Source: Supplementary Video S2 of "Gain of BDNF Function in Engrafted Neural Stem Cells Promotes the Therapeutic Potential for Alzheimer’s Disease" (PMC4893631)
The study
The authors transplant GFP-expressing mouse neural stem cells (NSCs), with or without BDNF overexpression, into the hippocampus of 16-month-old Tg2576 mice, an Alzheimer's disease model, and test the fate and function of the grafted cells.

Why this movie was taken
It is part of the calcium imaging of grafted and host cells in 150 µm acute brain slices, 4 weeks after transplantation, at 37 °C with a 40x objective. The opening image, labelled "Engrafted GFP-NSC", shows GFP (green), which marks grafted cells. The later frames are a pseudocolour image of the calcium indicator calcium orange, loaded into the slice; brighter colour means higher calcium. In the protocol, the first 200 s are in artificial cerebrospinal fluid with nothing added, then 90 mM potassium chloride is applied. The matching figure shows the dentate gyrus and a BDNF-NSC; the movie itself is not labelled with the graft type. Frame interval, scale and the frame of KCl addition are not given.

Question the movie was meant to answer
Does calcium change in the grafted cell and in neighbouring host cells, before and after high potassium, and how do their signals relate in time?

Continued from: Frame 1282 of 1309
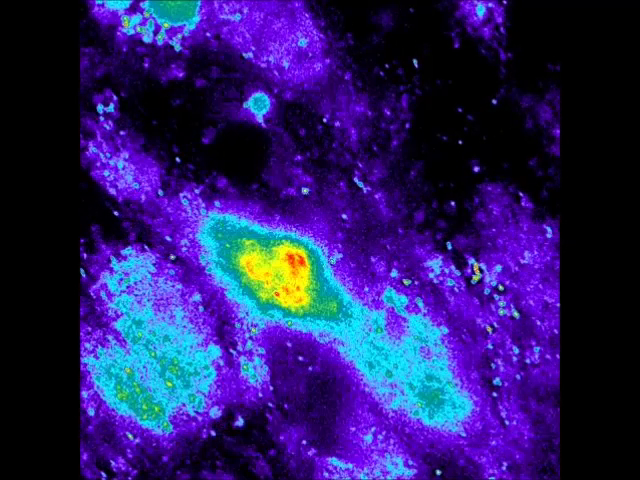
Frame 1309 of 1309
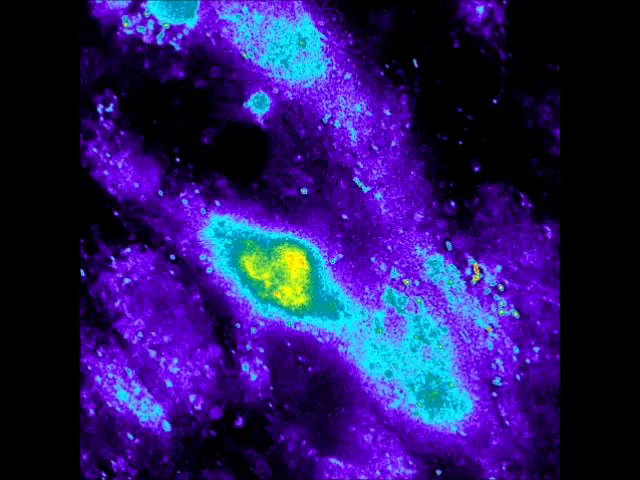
Host cell 6, beyond the round dark space, fires a late, abrupt calcium rise that then spreads along its mapped length past the graft, towards the double-channel speck and cell 2. Its body reaches nearly three times rest first; by the end the body is dimming as the band brightens. This is probably depolarisation or a store-release wave moving along one long process, and the authors' border for cell 6 supports a single cell, though a chain of cells is possible. Cell 6 also responded in the first episode, but there it followed cells 3 and 2, so the order has reversed.

Cell 2 and the graft's swelling brighten together at the last step, when cell 6's band reaches them, while the graft's soma does not join. The swelling's gain is therefore better explained by overlapping host signal than by a new graft response. The soma's visible drop at that step is mostly shared by the field; it ends slightly above rest. Cell 5 returns to rest and the far strip falls, as pumps clear them.

Graft and host both show clear calcium responses only after KCl, in no consistent order. That demonstrates calcium responsiveness on both sides, but not synaptic coupling.

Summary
A GFP-marked graft cell, identified by the title card as a BDNF-NSC at 28 days, survives among mapped host neighbours (frames 241–598). Real intervals are not given, so times here are frame numbers. In plain aCSF, graft and host show no calcium transients (601–874): relative to the shared flicker of the field, every cell region stays within about 3% of its mean, so leak and clearance are probably balanced.

Under the high-KCl caption (from 889), depolarisation probably opens voltage-gated calcium channels. Host cell 3 rises first (about 1003), then cell 2 and cell 5 on opposite flanks (1009–1024), then the graft's soma (1033–1036, peaking near 1045 at about 1.6 times rest), then host cell 6 (1045). Cell 3 recovers first and the soma last, and all are at rest by about 1093.

A second sequence starts in host cell 7 (1108–1117), crosses to the graft's thin tip (about 1126) and fills its soma (1135–1141), which exceeds twice rest (1150–1171). Cell 5 follows (about 1168) and then cell 2 (1183); both stay raised for a long time. Late rises follow in a strip beyond cell 5 (1258–1282) and in cell 6 (1303–1309). The soma ends slightly above rest.

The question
The movie answers this partly. Calcium clearly changes in both graft and host after KCl (1003–1309), compared with flat signals before it, although slow sampling could miss brief baseline events. Host cells precede the graft's soma in both episodes (cells 3, 2 and 5 in the first, cell 7 in the second), and other host cells follow it (cell 6 in the first; cells 5 and 2 in the second). The same neighbours change order between episodes: cells 2 and 5 lead the soma once and follow it once, and cell 3 stays quiet in the second. If the first 200 s of aCSF run from the first calcium image to the KCl caption, one frame is about 0.7 s and the delays between cells are seconds to tens of seconds, much slower than a synapse. Bath KCl can depolarise every cell directly, and with no spontaneous activity to compare, the sequence cannot establish synaptic coupling. One BDNF-NSC, without an unmodified graft or blockers for comparison, also cannot show a BDNF effect.

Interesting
1. The graft's swelling behaves like host cell 2, not like the graft. Its signal correlates with cell 2 in both episodes (r about 0.95) but hardly with the soma in the second (r about 0.04), whereas the connecting process follows the soma (r 0.96 and 0.82). Cell 2 probably overlaps the swelling, although separate calcium entry there is possible. I am fairly confident of the pattern, less of the cause. Test with a graft-restricted calcium sensor and fast confocal stacks.

2. Calcium returned in separate, differently directed sequences, cell 3 to cell 2 to graft, then cell 7 to graft tip to soma, rather than one sustained rise. Local waves, released potassium or glutamate, or uneven potassium could cause this. Spreading depolarisation travels at 1.7–9.2 mm per minute (PMC9410770) and would cross this 70 µm field in less than three seconds, so on the conditional time scale above it would be too fast. The recurrence is clear; its mechanism is uncertain. Test with time-stamped imaging, potassium electrodes, and block of sodium channels, glutamate receptors, gap junctions or calcium stores.

3. The whole field changes brightness together, by about a tenth at the KCl caption and by about a sixth or more near 1015 and 1117, so a dimmer graft can be mistaken for calcium clearance. The double-channel speck, probably lipofuscin, is no reference for this, because it brightens with cells 3 and 2 around it (1009–1063) and again with cell 6 (1303). My confidence is high for the field-wide change and moderate for the speck. Test with raw, unscaled intensities and spectral imaging of unloaded slices.

